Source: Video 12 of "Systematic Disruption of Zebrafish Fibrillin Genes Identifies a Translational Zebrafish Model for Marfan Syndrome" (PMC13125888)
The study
The authors disrupt the zebrafish fibrillin genes (extracellular matrix proteins; human FBN1 variants cause Marfan syndrome) with CRISPR/Cas9 and examine the heart and vessels of embryos and adults.

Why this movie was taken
It is part of the examination of blood vessels in young fish. It shows the tail region of one living Tg(globin:GFP) zebrafish at 3 days postfertilization. The video title gives the genotype as fbn3–/– (frameshift deletion in exon 4 of fibrillin-3), although its caption text also says "wild-type", probably a copying error. globin:GFP marks erythrocytes (red blood cells) in green. Single panel, fluorescence only. Whether this fish belongs to the mild or severe group, the orientation, frame interval, total duration and scale are not stated.

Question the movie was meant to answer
Where in the tail is the green signal found, and how do the labelled blood cells behave over the recording?

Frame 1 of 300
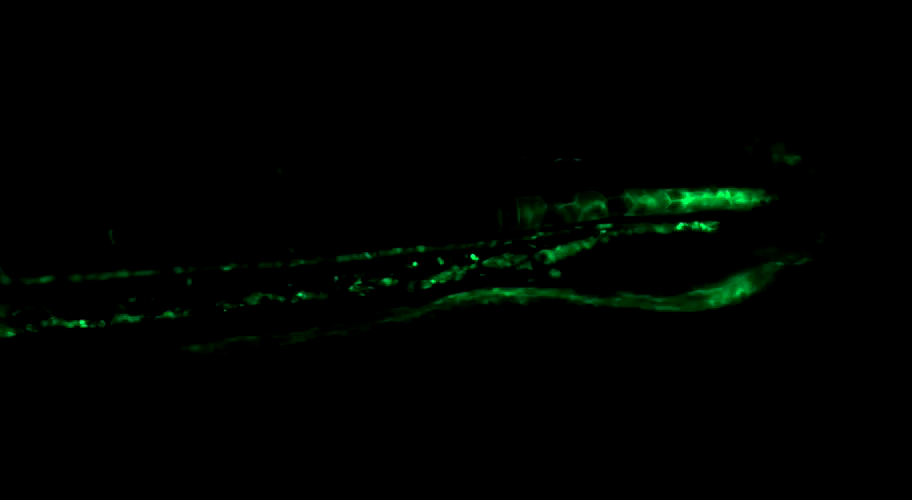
Primitive red blood cells, marked by globin:GFP, fill the main vessels of this 3-day-old tail. Normally the heart drives them tailward through the caudal artery beneath the notochord; they turn near the tail tip and return headward through the caudal vein, a broader, branching plexus that also houses blood-forming tissue. Fibrillins form extracellular microfibrils that help tissues withstand stretch, and earlier work on another zebrafish fibrillin gene, fbn2b, linked its loss to a dilated caudal vein and fin-fold defects. The recording can therefore test whether blood still completes this loop in a fish listed as fbn3–/–.

Here the probable artery carries a thin file of signal in short, gapped stretches, consistent with cells passing singly or in small groups. Below it, the probable vein holds irregular clumps and a few very bright cells, which could be crowded, slow or lodged; one frame cannot separate these, or show flow. The two paths converge toward the tail tip, as expected at the artery-to-vein turn.

Not all signal is blood. Large rounded cells outlined above the vessels look like vacuolated notochord cells, and the continuous ventral band is probably fin-fold or skin tissue; either could reflect off-target reporter expression or autofluorescence.

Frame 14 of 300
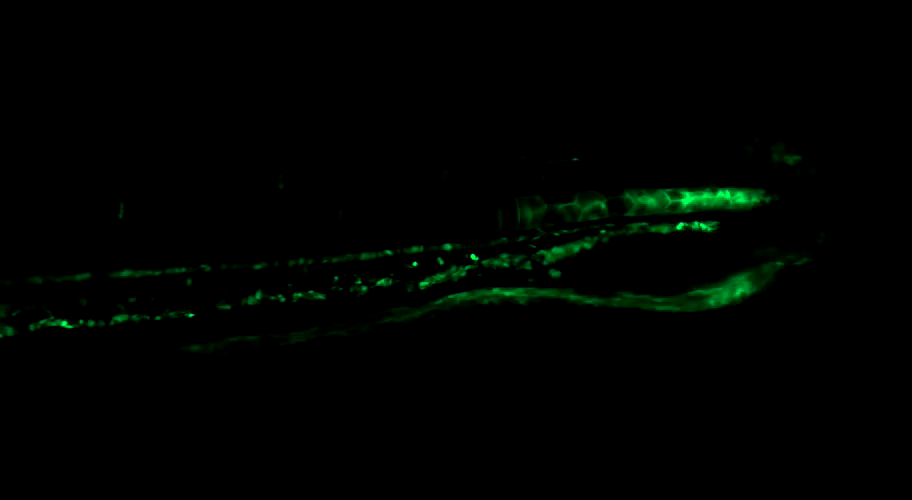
Blood is circulating through the tail loop. In the dorsal file, a train of erythrocytes keeps its spacing while it slides toward the tail tip, and in the ventral channel a very bright cell and its neighbours drift headward at about half that pace. Opposite directions confirm the artery and vein assignments. The arterial train surges early in the interval, then slows without stopping, probably one heartbeat pushing blood followed by relaxation; the venous drift is also quicker around that surge.

A lone, elongated erythrocyte climbs dorsally away from the artery, most likely through an intersegmental vessel, while a fainter cell moves ventrally toward the vein, perhaps along a draining branch.

Not all labelled cells travel. Two very bright cells between the vessels and the cluster near the tail tip hold position, so they may be lodged or resident in the blood-forming tissue. The notochord and ventral band also stay fixed, supporting their reading as non-blood tissue.

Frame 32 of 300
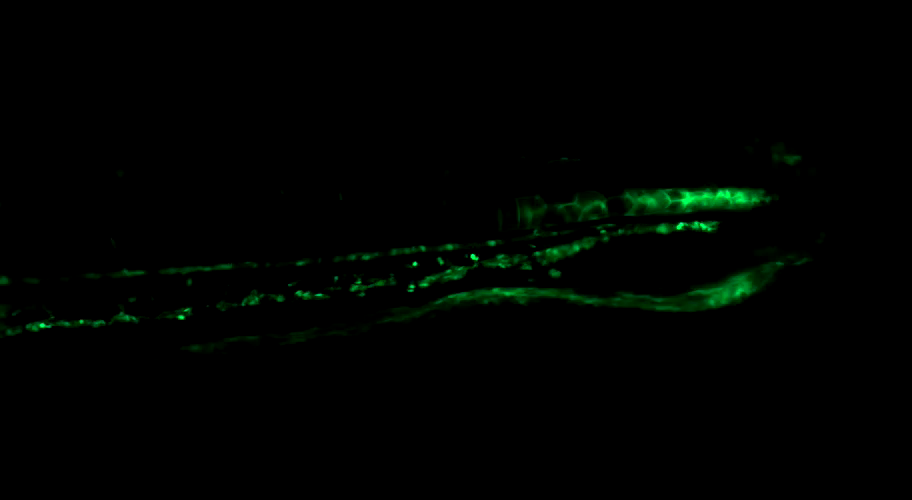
The heart is still driving blood in pulses, and the vein smooths them. The arterial erythrocyte train moves tailward quickly at first, slows to about a third of its peak pace, then speeds up again at the end, consistent with the start of another beat. Venous cells drift headward more steadily, covering a bit over a third of the arterial distance and slightly faster while the artery slows. This weakens the earlier link between venous speed and the arterial surge; delayed, damped transmission through the distal bed is more likely.

A second elongated erythrocyte leaves the artery where the first climbed dorsally and follows it, which strengthens the case for a perfused intersegmental vessel admitting cells singly. Nearer the tail tip, traffic runs the other way: a small cell descends toward the artery from its dorsal side, while another emerges from the artery's ventral edge and slants headward toward the vein. That is probably an intersegmental vein returning blood.

Dorsal to the vein, a few labelled cells and a fine strand stay put while blood passes beneath, so they are probably outside the main stream. The distal cluster also remains fixed.

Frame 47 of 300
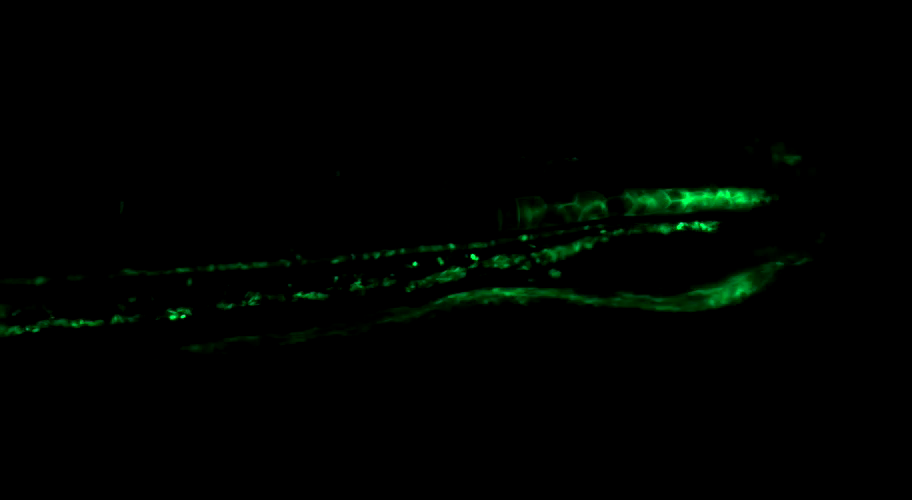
The circulation runs through most of another heartbeat. Arterial erythrocytes advance quickly, decelerate to between a quarter and a third of that speed without stopping or reversing, then accelerate again at the end. Continued flow between beats suggests that arterial recoil and downstream resistance keep pressure up, although wall motion cannot be seen.

The elongated erythrocyte in the dorsal branch follows the same rhythm: it climbs quickly, almost stalls, then moves again as arterial flow picks up. That supports direct feeding of this intersegmental vessel by the artery.

In the vein, the brightest travelling cell drifts headward more evenly, covering roughly 40% of the arterial distance, consistent with a wider, damped return path. It loses its single bright core near the end, probably by rotating, leaving focus or separating from an overlapping neighbour. A small bright cell within the same venous row stays in place as others advance, so it may adhere to the wall or sit in a side pocket. The distal cluster still does not move.

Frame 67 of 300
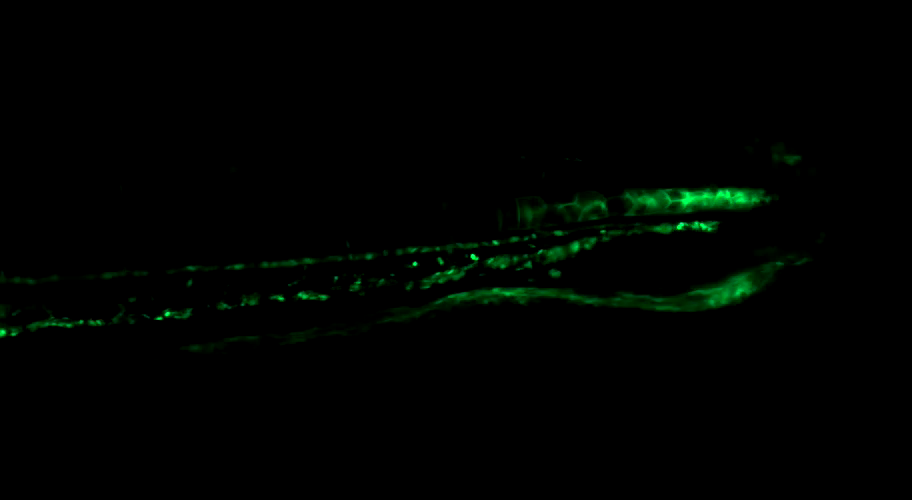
Another heartbeat carries erythrocytes down the artery: they advance quickly, travel at about half that speed through the middle of the interval, then accelerate again at the end. New cells enter from the trunk, so the stretch nearest the trunk, gapped before, is now more evenly filled. This suggests that the gaps reflect uneven loading of cells rather than interrupted flow.

Venous flow is uneven across the channel. Near the trunk, a bright cell drifts headward about a third as far as the arterial cells, while a small cell farther back in the same stream stays fixed as neighbours pass it, probably held at the wall or in a side pocket of the plexus.

The elongated erythrocyte in the dorsal branch climbs a little farther, then fades, probably by leaving focus. Another cell appears just dorsal to the artery nearer the tail tip, perhaps entering a second intersegmental vessel. A faint cell creeping ventrally between artery and vein modestly supports a draining branch.

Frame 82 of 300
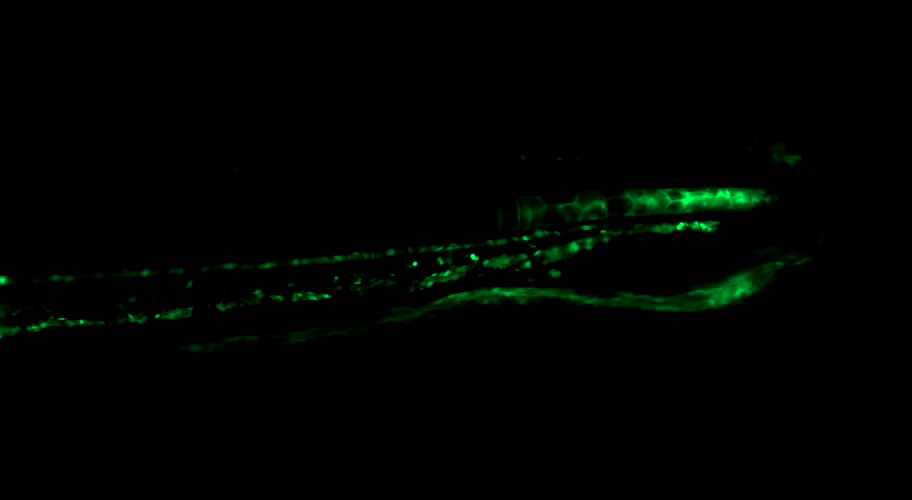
The heart drives another pulse through the artery: erythrocytes near the trunk glide tailward, slow to roughly a third of their starting speed without stopping, then accelerate above it at the end. With that surge a much brighter cell, or a tight cluster, enters from the trunk, suggesting that erythrocytes differ in reporter content or overlap.

Venous cells keep drifting headward, at about half arterial speed near the trunk. The dark gaps in the venous row stay in place while the pattern of cells between them changes. Overlying pigment cells, which commonly line this part of the larval tail, could shade the vein here; tissue between plexus channels could also do so. This corrects the earlier reading of the clumps: some are probably windows onto a moving stream, not lodged cells. The small held cell still stays put as neighbours pass.

The cell just dorsal to the artery dims, probably leaving focus, but keeps climbing slowly away from it. A second intersegmental vessel therefore carries blood dorsally, far more slowly than the artery feeding it.

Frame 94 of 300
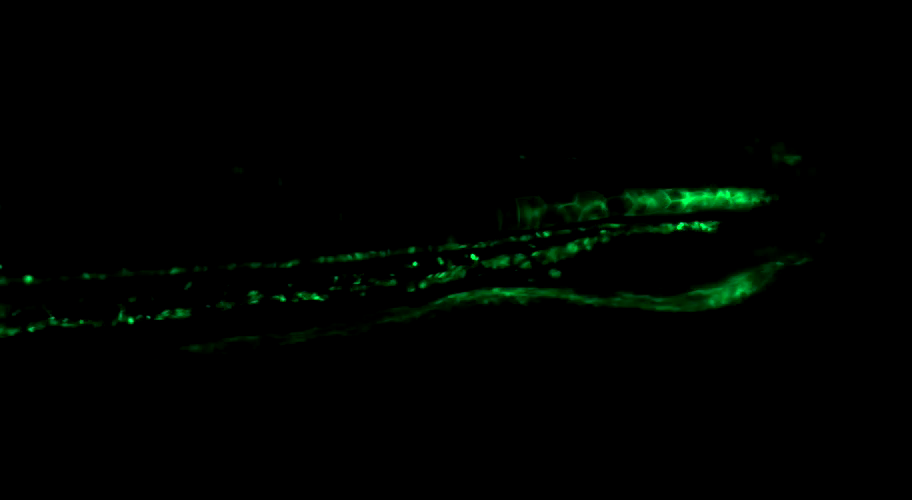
The arterial pulse that began in the previous interval peaks and relaxes. The very bright erythrocyte, or tight cluster, enters fully from the trunk, moves quickly at first, then slows to just over half speed without stopping. It stays compact and keeps nearly constant spacing from the dimmer pair ahead. Its brightness therefore does not alter its transport, and no loose clump breaks up under the changing flow.

At the trunk edge, a small cell appears just dorsal to the artery and climbs steadily away from it, which makes a third perfused intersegmental vessel likely. Close to the tail tip, a faint elongated cell also leaves the artery's dorsal edge and starts across the notochord. Between these sites, traffic runs toward the vein: a dim cell ventral to the artery sinks to the venous plexus and merges with its dorsal edge.

Venous cells drift headward about half as far as arterial cells while the pulse relaxes. They pass the still-fixed small cell and the foot of the fine strand, supporting the view that both are anchored or outside the main stream.

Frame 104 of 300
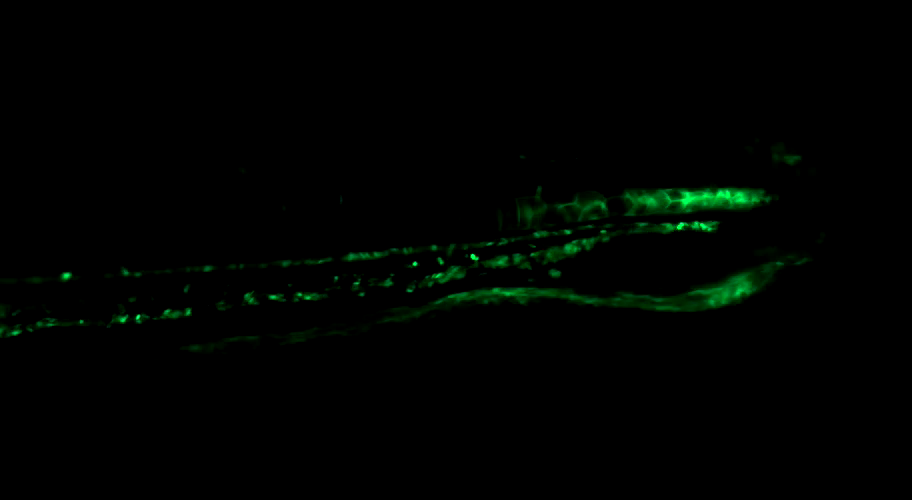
The next heartbeat reaches the tail. The very bright erythrocyte, or tight cluster, accelerates to about one and a half times its opening pace, then relaxes to roughly half its peak. It holds its spacing from the dimmer pair ahead, so the pulse moves the arterial file as one column.

Venous cells near the trunk are slower at first, then speed up after the artery does and stay quick as it slows. They cover about a third of the arterial distance. The lag fits a damped, delayed pulse crossing the distal bed.

The small held cell remains fixed while the venous stream passes it.

The cell climbing at the trunk edge leaves the field, continuing dorsally. Close to the tail tip, the faint erythrocyte that left the artery finishes crossing the notochord and emerges as an elongated cell at its dorsal margin, so a distal intersegmental artery is open. Trunkward of it, a blurred cell approaches the artery from its dorsal side, passes across its path and begins to emerge ventrally, as expected in an intersegmental vein running beside the artery.

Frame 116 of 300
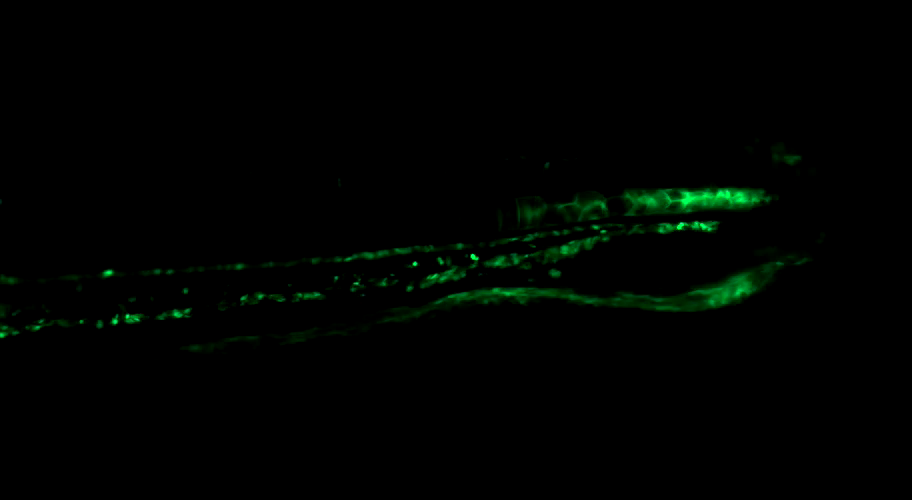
The heart passes from the trough of one beat through the upstroke of the next. The very bright arterial erythrocyte, or tight cluster, advances slowly at first, then accelerates about threefold while new cells enter from the trunk, and begins to ease by the end. Forward creep without reversal suggests that upstream pressure still exceeds resistance late in relaxation.

Near the trunk, venous cells drift headward more evenly and do not share the sharp acceleration. They reach more than half of arterial pace during the trough, then fall well behind, as a damped venous return should. The small held cell remains fixed.

The elongated cell at the dorsal notochord margin moves dorsally away from it, strengthening its reading as an erythrocyte in a distal intersegmental vessel. A second, fainter cell farther trunkward, the slow climber first seen just dorsal to the artery, continues up its own vessel, so several branches are perfused. The cell that crossed the artery now descends ventrally toward the vein, in line with its earlier path.

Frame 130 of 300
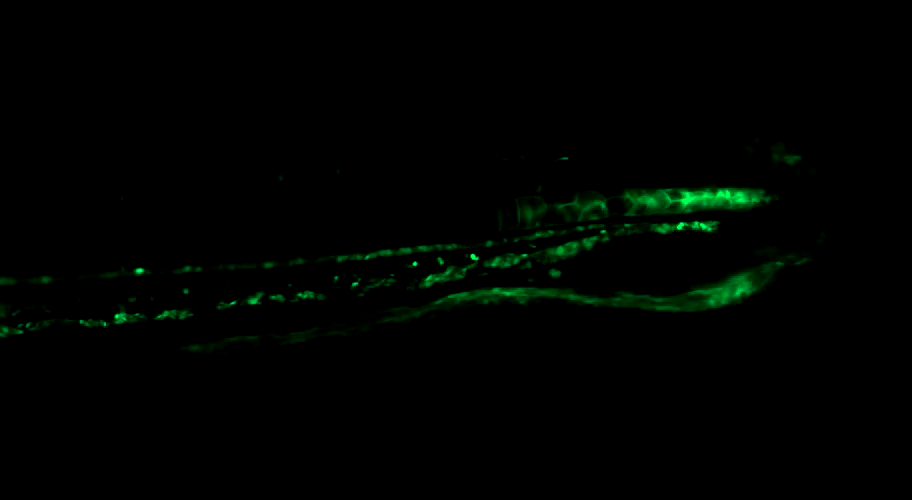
The heart completes one fast-slow-fast cycle in the tail. The very bright arterial erythrocyte, or tight cluster, runs quickly, drops to under a third of that speed without stopping as it passes the mouth of the first dorsal branch, then accelerates past its starting pace. Venous cells near the trunk drift headward far more evenly, covering about a third of the arterial distance. They deform and crowd as they pass the small held cell, while the dark gaps stay in place.

Return flow shows at two places. Near the trunk, a faint cell descends from beside the artery toward the vein, quickly at first and more slowly during the arterial lull, then fades before reaching it. Nearer the tail tip, the cell that crossed the artery completes its descent and merges with the venous plexus, direct support for an intersegmental vein emptying into the caudal vein.

The elongated erythrocyte dorsal to the notochord stops climbing, turns along the body axis and creeps tailward. It has probably entered the dorsal longitudinal vessel that links intersegmental vessels, where flow can locally run either way. A fainter cell emerges from the notochord's dorsal margin behind it, and the slow climber farther trunkward also continues.

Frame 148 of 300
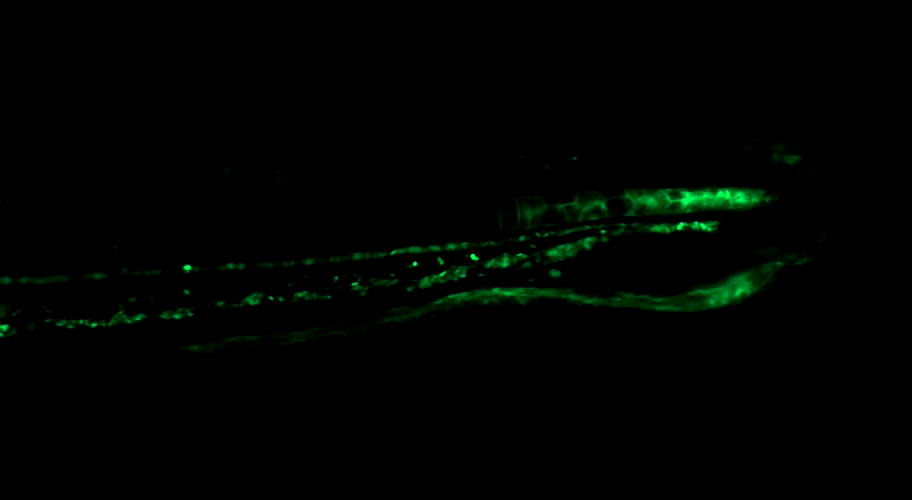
The artery is visibly splitting its traffic at a branch point, the same dorsal branch that carried the first climbing cells. Behind the very bright erythrocyte, or tight cluster, one faint cell leaves the artery and climbs dorsally as arterial flow begins to slow. A dimmer group then reaches the same spot and divides: an elongated cell peels off dorsally while its neighbours continue tailward. That second cell lingers at the mouth during the arterial lull, then accelerates up the branch as flow recovers. Repeated use of one exit is strong evidence for an open intersegmental artery fed by pulsatile pressure, with cells entering singly.

The heart again drives a fast-slow-fast cycle: the bright arterial cell falls to a bit under half speed without stopping, then recovers. Venous cells near the trunk drift headward at just under a third of the arterial distance and more evenly, reshaping as they crowd past the fixed strand.

The erythrocyte in the probable dorsal longitudinal vessel keeps creeping tailward, so this connection remains slowly perfused.

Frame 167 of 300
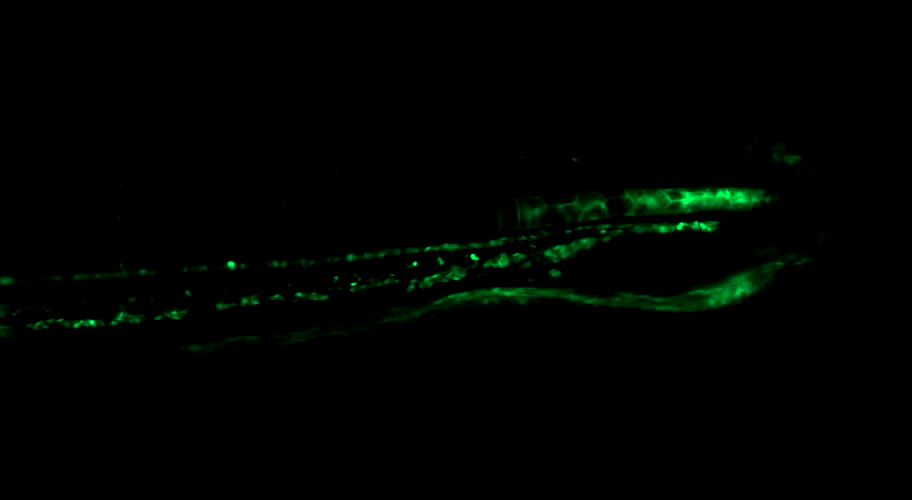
A second erythrocyte now uses the probable dorsal longitudinal vessel, strengthening the case for a continuous connection. The fainter cell that followed the first up the same distal intersegmental vessel turns along the body axis and creeps tailward to about where the leader had been, after the leader fades from view. It keeps moving through the arterial lull, so flow at this level is slow but less pulsatile.

The heart drives another fast-slow-fast cycle. The very bright arterial erythrocyte, or tight cluster, falls to about a third of its later peak speed, surges, then starts slowing again without reversing. Venous cells near the trunk drift headward more evenly and reach over half of arterial pace during the lull. The main venous clump keeps its place while its internal pattern changes, again favouring a stream seen through fixed windows.

A small round cell between artery and vein, stationary early in the recording, now creeps only slightly ventrally as both flow past. It is probably caught in a slow side channel. More cells leave the artery at the used branch point and climb dorsally.

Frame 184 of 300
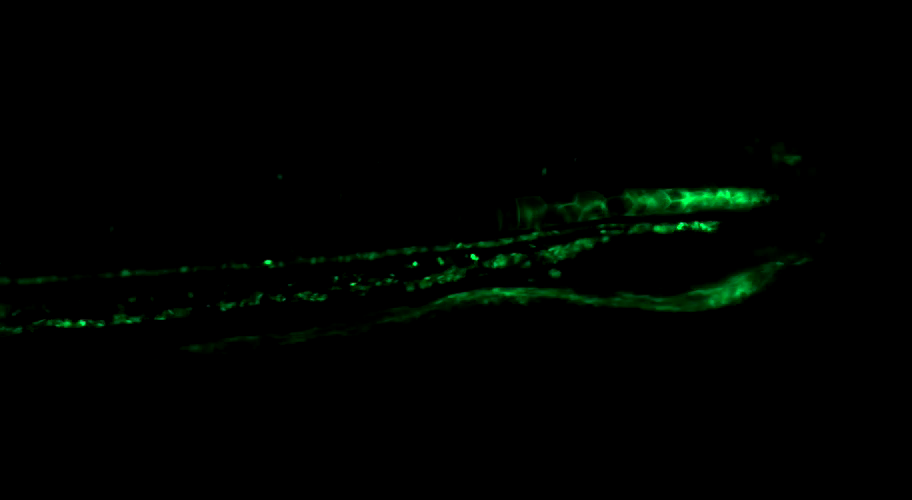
The heart carries the tail through the trough of one beat and into the next. The very bright arterial erythrocyte, or tight cluster, creeps tailward, surges to about two and a half times that pace, then slows to roughly half its peak without reversing. As it surges, its round outline flattens along the flow and a dimmer companion shows beneath it, favouring overlapping cells or one turning disc.

The branches respond to the same push. The faint cell at the used branch point climbs slowly, then faster once the artery surges, reinforcing an open intersegmental artery. A new cell rises from the dorsal notochord margin near where an earlier one did, also gaining speed. A third, farther trunkward, seems to edge ventrally, possibly in a draining intersegmental vein. The second cell in the probable dorsal longitudinal vessel stalls and fades.

Venous cells near the trunk still drift headward while the dark gaps persist. The small round cell between the vessels creeps only slightly, so it is nearly stagnant, not firmly lodged.

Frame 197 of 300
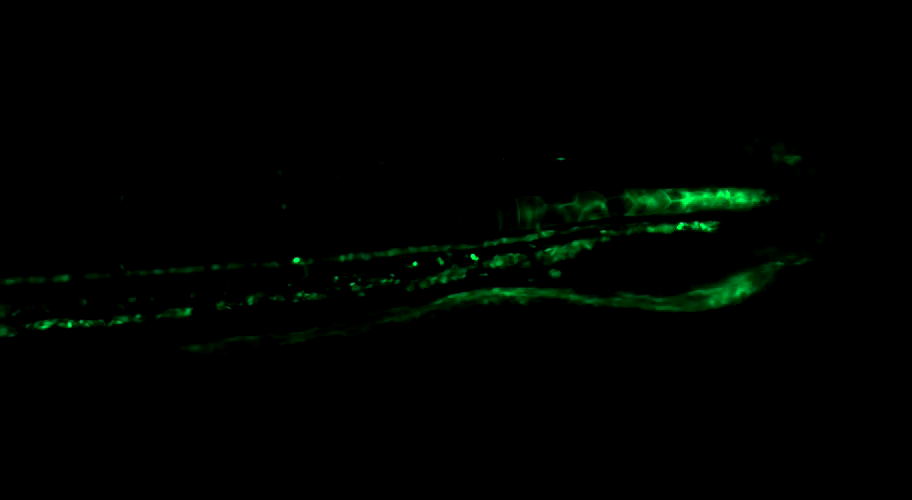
Blood draining dorsal-to-ventral is now visible in detail, the return half of the trunk circuit. A faint, elongated erythrocyte appears just dorsal to the artery ahead of the very bright cell, slides obliquely across the artery's path without joining the tailward stream, and emerges ventral to it, heading for the vein. A rounder cell, the one that earlier seemed to edge ventrally, keeps descending behind it along roughly the same line, the one used near the start of the recording. This is strong evidence for an intersegmental vein passing beside the artery, although neither cell is seen entering the caudal vein. Nearer the trunk, another cell descends below the artery along the draining branch used before.

Supply continues elsewhere. The cell at the used branch point climbs on, while the one rising from the dorsal notochord margin turns tailward and elongates along the body axis, as earlier cells did in the probable dorsal longitudinal vessel.

The artery passes through a lull into the next beat: its very bright cell slows, then roughly doubles its pace and is easing again by the end. Venous cells near the trunk drift headward a little under half as far as the nearby arterial file, more evenly.

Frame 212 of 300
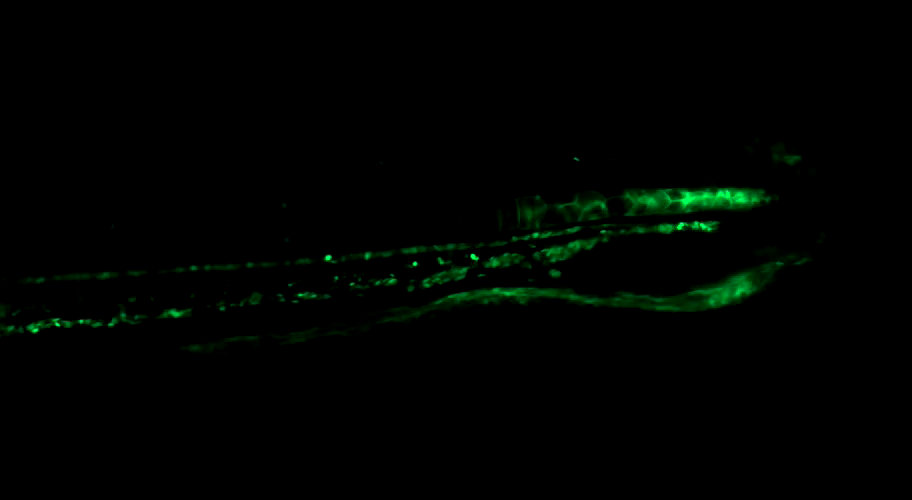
The trunk circuit's return limb keeps draining. The elongated erythrocyte that crossed the artery bends headward below it, thins into an oblique streak aimed at the vein, then fades before visibly joining. Behind it, the rounder cell descends toward the artery, and another cell follows the same line from farther dorsal. Three cells using one downward route make an intersegmental vein the best explanation.

The heart carries the artery from a lull into another push: the very bright erythrocyte, or tight cluster, slows to a little over half its early pace, then surges to about one and a half times it. At the used branch point, a fresh cell leaves the artery and climbs dorsally, mostly late in the interval, as pulsatile feeding predicts. The cell in the probable dorsal longitudinal vessel instead moves tailward steadily, so the pulse seems damped by then.

Venous cells keep drifting headward, filling a gap near the trunk, while the arterial file leaves a sparse stretch there, again suggesting uneven cell loading.

